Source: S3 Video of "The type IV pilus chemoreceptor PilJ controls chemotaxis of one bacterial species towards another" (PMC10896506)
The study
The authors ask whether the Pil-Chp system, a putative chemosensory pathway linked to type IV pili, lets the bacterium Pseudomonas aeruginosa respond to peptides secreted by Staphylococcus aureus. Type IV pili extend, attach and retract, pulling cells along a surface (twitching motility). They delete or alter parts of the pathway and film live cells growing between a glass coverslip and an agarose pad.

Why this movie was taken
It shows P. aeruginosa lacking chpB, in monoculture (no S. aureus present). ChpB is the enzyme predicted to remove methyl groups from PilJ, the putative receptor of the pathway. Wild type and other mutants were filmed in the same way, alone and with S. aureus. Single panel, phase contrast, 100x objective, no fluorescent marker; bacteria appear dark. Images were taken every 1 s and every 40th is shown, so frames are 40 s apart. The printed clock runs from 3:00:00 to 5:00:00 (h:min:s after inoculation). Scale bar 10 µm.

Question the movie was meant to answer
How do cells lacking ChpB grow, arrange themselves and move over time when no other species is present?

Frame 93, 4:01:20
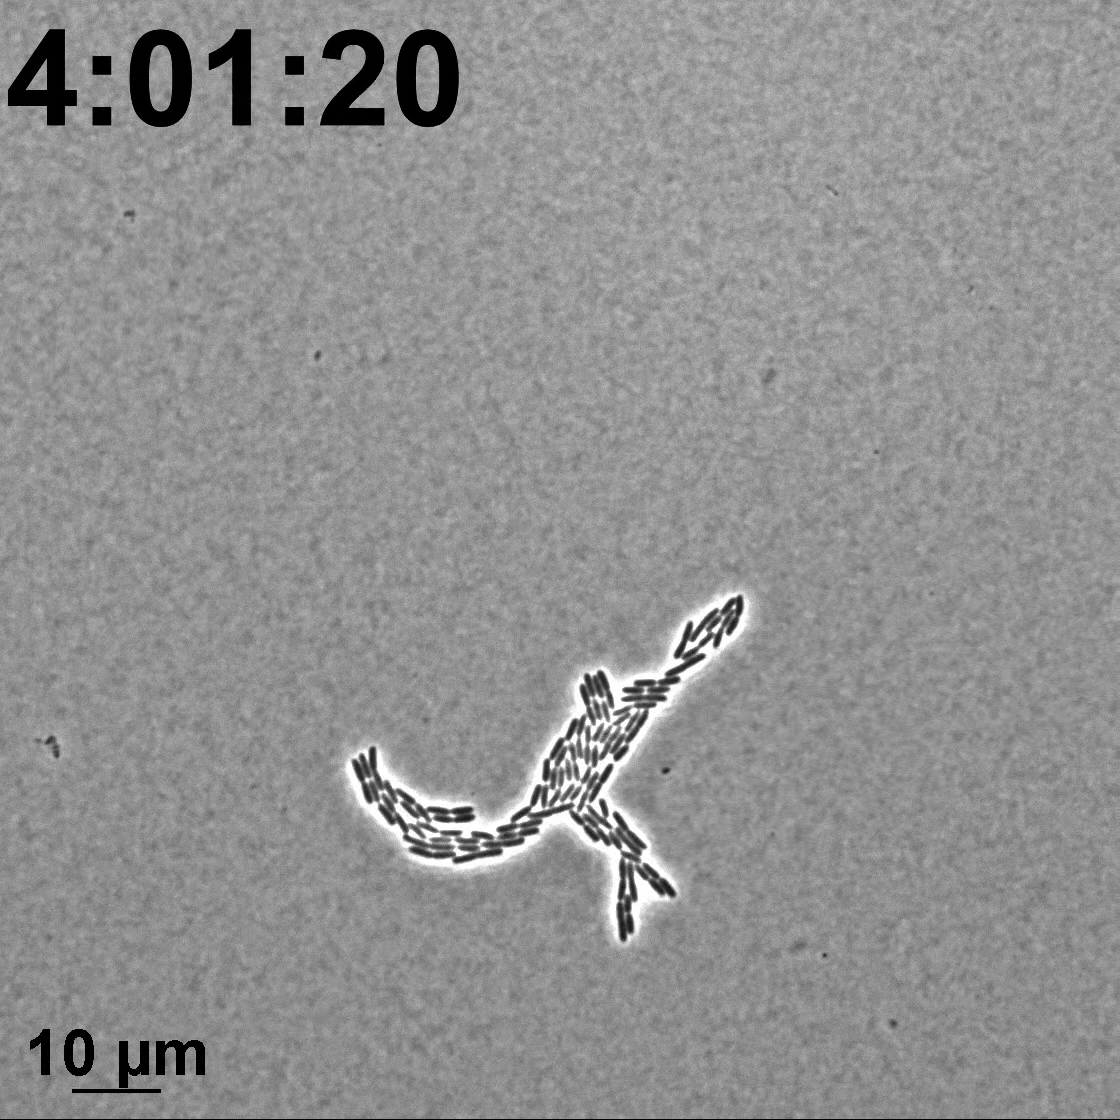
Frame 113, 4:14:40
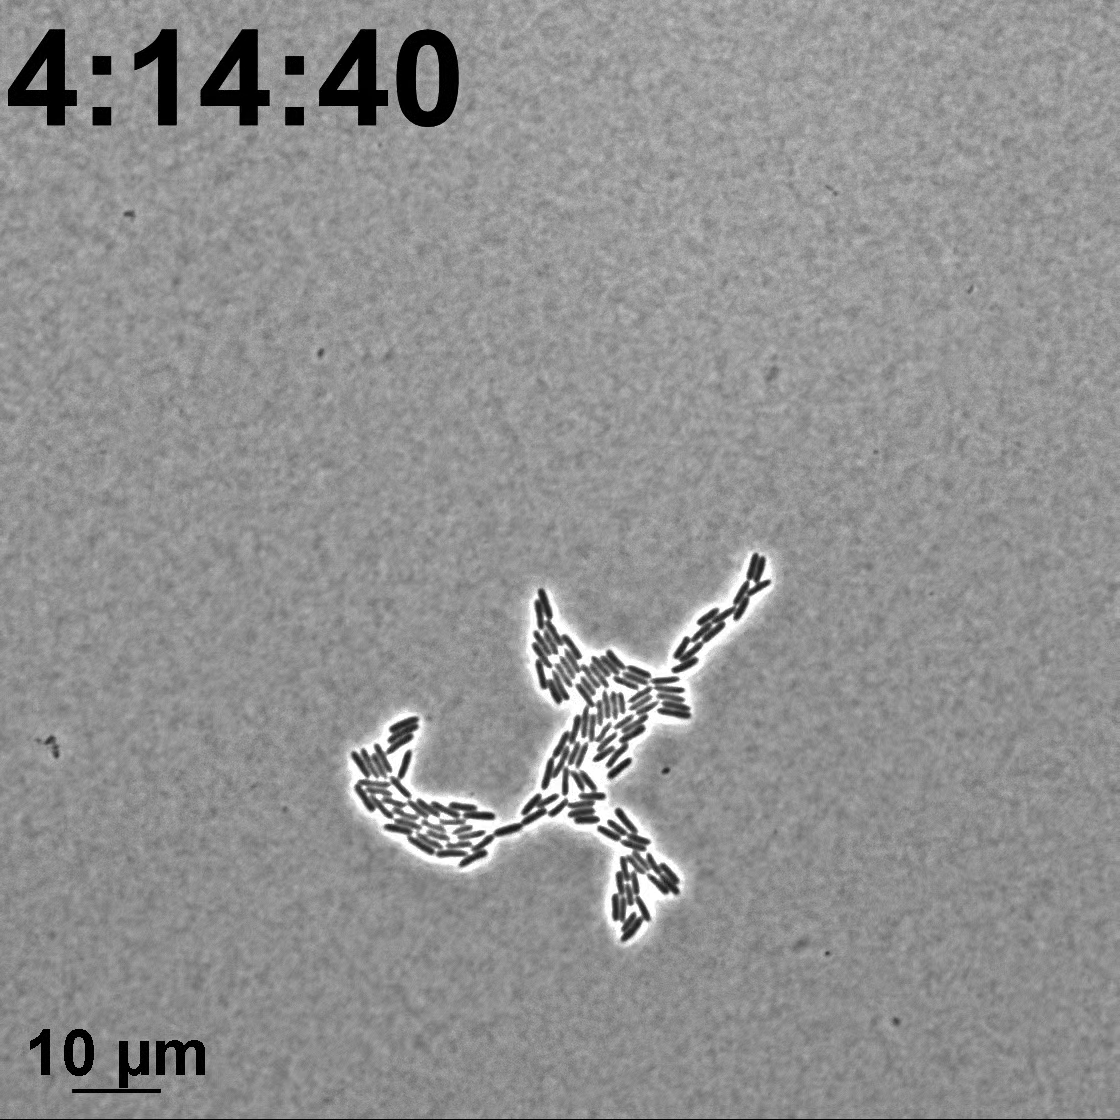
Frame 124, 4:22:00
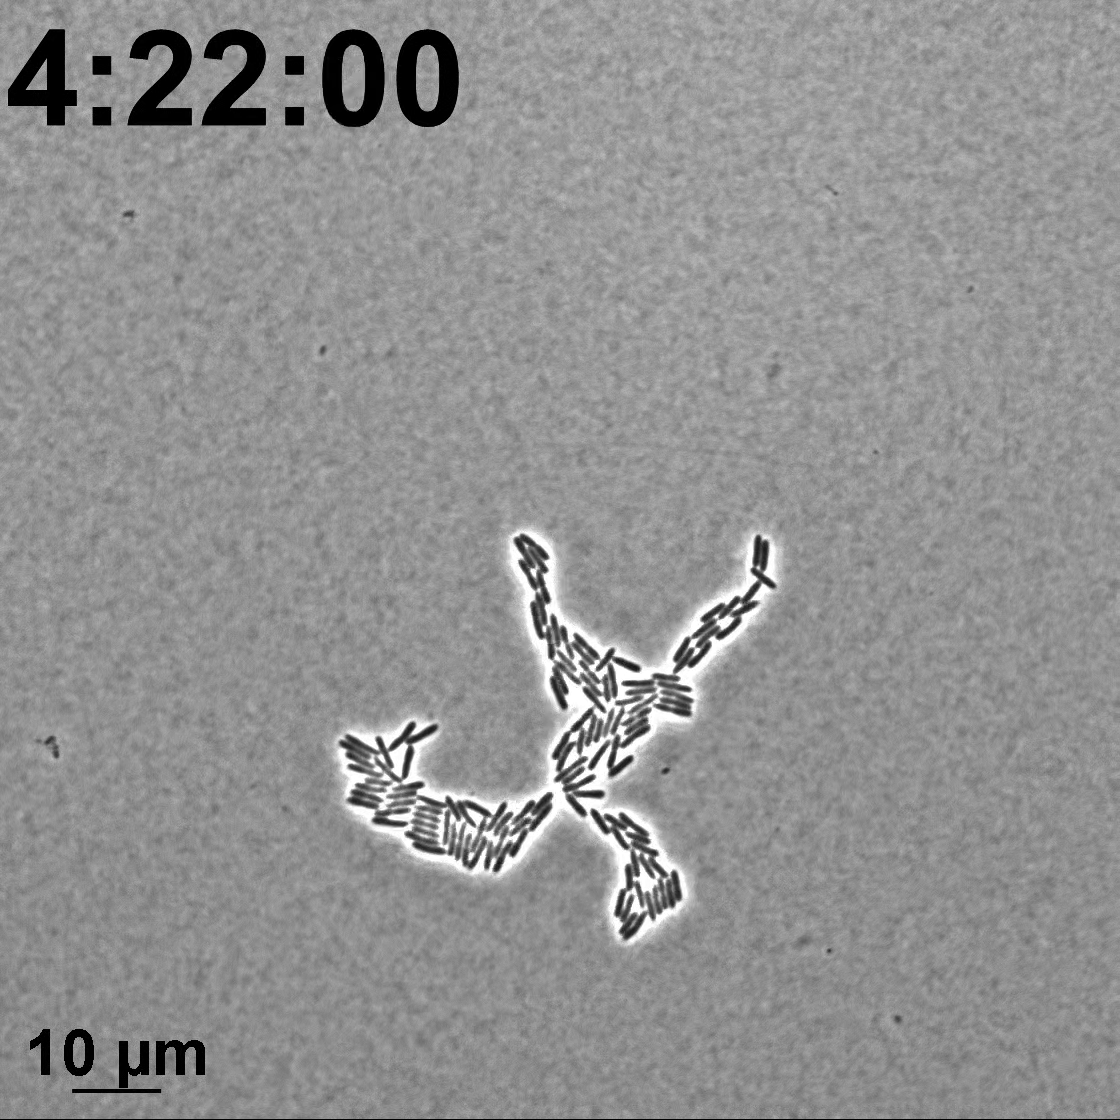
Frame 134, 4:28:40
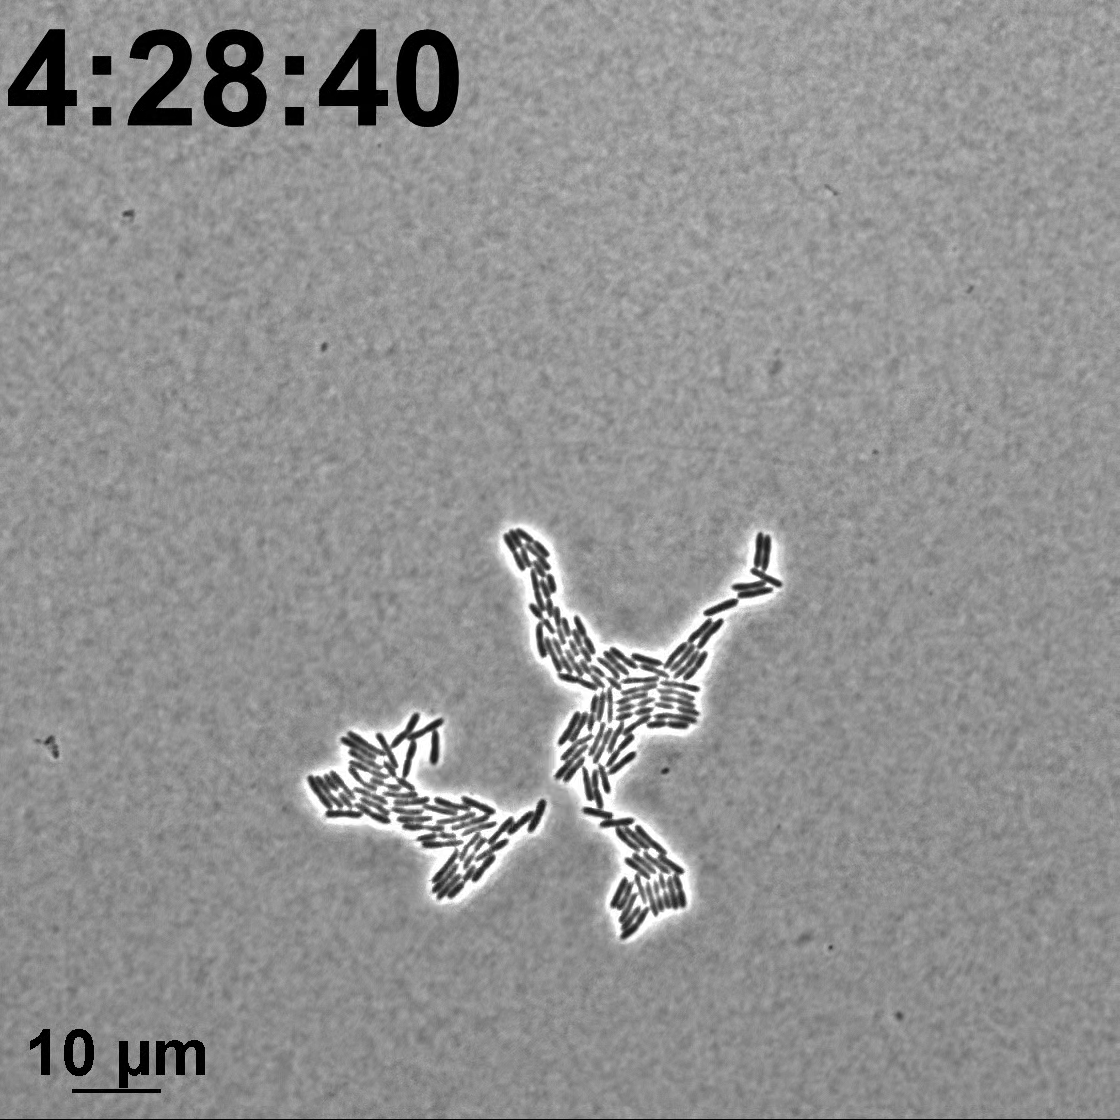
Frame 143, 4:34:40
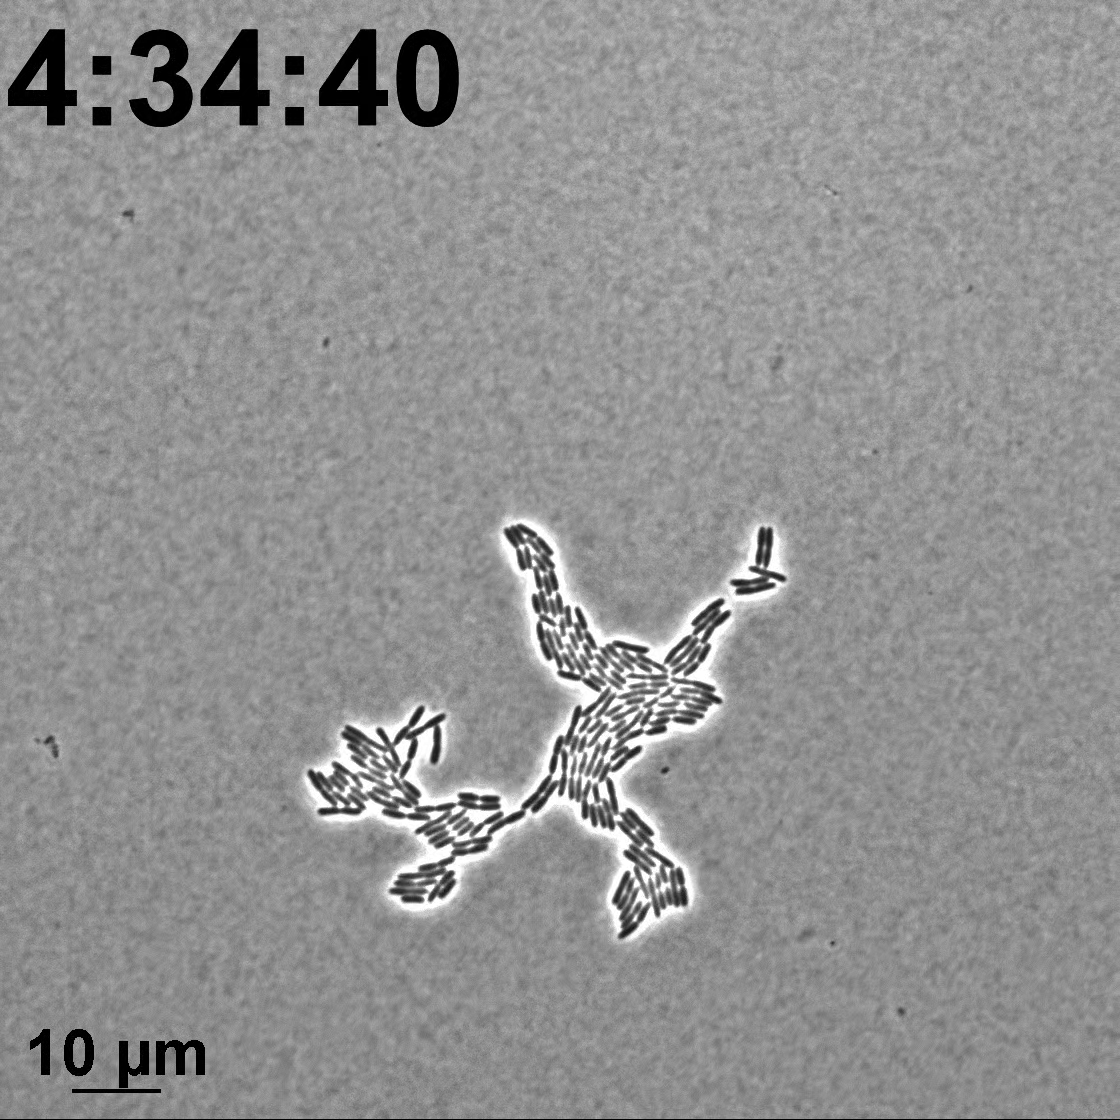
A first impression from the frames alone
Without any partner species the mutant forms an open, branched network with detached groups. Seen: a compact 32-cell cluster becomes several thin arms, gaps and packets, with just over three hundred cells. The notes report that one wild-type monoculture colony of similar cell number was more filled with shorter arms. Established: wild type usually moves as rafts in monoculture. Inference: excess PilJ methylation may raise baseline exploration even without the S. aureus signal, so the mutant might be partly switched on. One colony per strain cannot separate this from colony-to-colony variation.

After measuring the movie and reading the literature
Bacteria lacking ChpB spread as tendrils unprompted
In one movie, Pseudomonas cells lacking the enzyme ChpB grew alone into a thin-armed, open colony, whereas the one wild-type colony filmed alone was a filled patch at the same size; the source paper already reports this behaviour in words.

The needed replicates cannot be had here: there is one ΔchpB monoculture movie and one of wild type, and no complemented colony filmed alone. The only test of the 'switched on' idea in monoculture, a cAMP reporter, shows no significant rise in ΔchpB. With that said, the shape is real.

Wild-type Pseudomonas aeruginosa alone usually expands as rafts. This ΔchpB colony grows from 94 to 1010 µm² of occupied area, and new cells lengthen arms rather than thicken a patch. Above 250 µm², 12 of 12 sampled frames have a mean depth of 0.86-1.11 µm, against 1.40-3.10 µm in 7 of 7 wild-type frames. The depth contrast near 900 µm² survives six segmentation settings. Hull filling agrees (0.27-0.36 versus 0.47-0.59), but it is fragile: a looser threshold drops wild type to 0.34-0.37. Below 250 µm² filling overlaps.

Two parts of the claim do not mark this strain. Detached groups make up 4-5% of cell area at the end, and the wild type at matched size has 4.5%. Thin, ragged outlines also occur in hypermotile ΔpilK, whose depth (1.17 µm) and perimeter at f172 approach ΔchpB; only its filling is higher. By eye, the two altered-PilJ strains are open too, because they break up early. Of five other monoculture movies, two lack an open form.

The paper already reports the behaviour. It says ΔchpB, alone or with S. aureus, moves away from the microcolony in groups in all directions, later calls the pattern tendril-like, and proposes raised pilus activity. Its step and MSD figures come from coculture. It reports that a flagellum-less ΔchpB behaves alike, and restores directional motility, not shape, by complementation. It also reports fewer but larger steps with longer pauses, so 'more active' is too simple.

I favour raised baseline movement of groups as the cause, about 75%, resting mainly on the authors' statement; colony-to-colony variation is the main rival at about 20%, and ΔpilK shows how far dishes can differ. That excess PilJ methylation or an active kinase is responsible is predicted in Fig 2A but untested. What is left as new is a size-matched measurement of a published phenotype in one colony per strain, so the score is low.

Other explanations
1. Colony-to-colony or dish-to-dish variation: about 20%. For: n=1 per strain; ΔpilK ranges from compact to dispersed between dishes. Against: the authors' general statement on ΔchpB and similar early filling.
2. Growth-driven pushing or buckling alone: about 3%. For: arms lengthen during division. Against: the ΔpilK growing colony stays filled, 0.66-0.77 at 450-1050 µm² in 9 of 9 frames; packets separate from arm tips (frames 165-181).
3. The full exploratory switch seen with S. aureus: under 2%. Against: wild type then leaves as single cells, while here groups predominate by eye; cAMP not significantly raised.
4. Segmentation, scale or splice artefact: under 2% for the shape itself, visible by eye and robust in depth; the filling ratio alone is threshold-sensitive.

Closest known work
Nearest: PMC10896506 (source, opened): same strain, same movie, same observation in words and the same idea of raised pilus activity. Left as new: only size-matched numbers for colony shape, one colony per strain. PMC6910820 (opened, passages only): wild type alone expands as rafts and S. aureus makes single cells leave; no ΔchpB result in the passages returned. PMC12632253 (opened, passages only): review; PilK and ChpB needed for PilJ methylation in vivo and for directional motility; no colony-shape result in the passages returned. PMC10519157 (search listing, not opened): PilG and PilH antagonism in pilus extension and polarity.

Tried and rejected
Two segmentations rejected after overlays: a check missed dense interiors and kept debris; a check still lost interiors; a check returned no output. Detached fraction rejected as a discriminator (equal in wild type). Perimeter and depth rejected as specific to ΔchpB (hypermotile ΔpilK similar). Matching by clock rejected (wild-type intervals irregular). Threshold test showed wild-type filling can fall to 0.34-0.37, so depth, not filling, carries the wild-type comparison. Single-cell tracking not attempted at 40 s spacing.

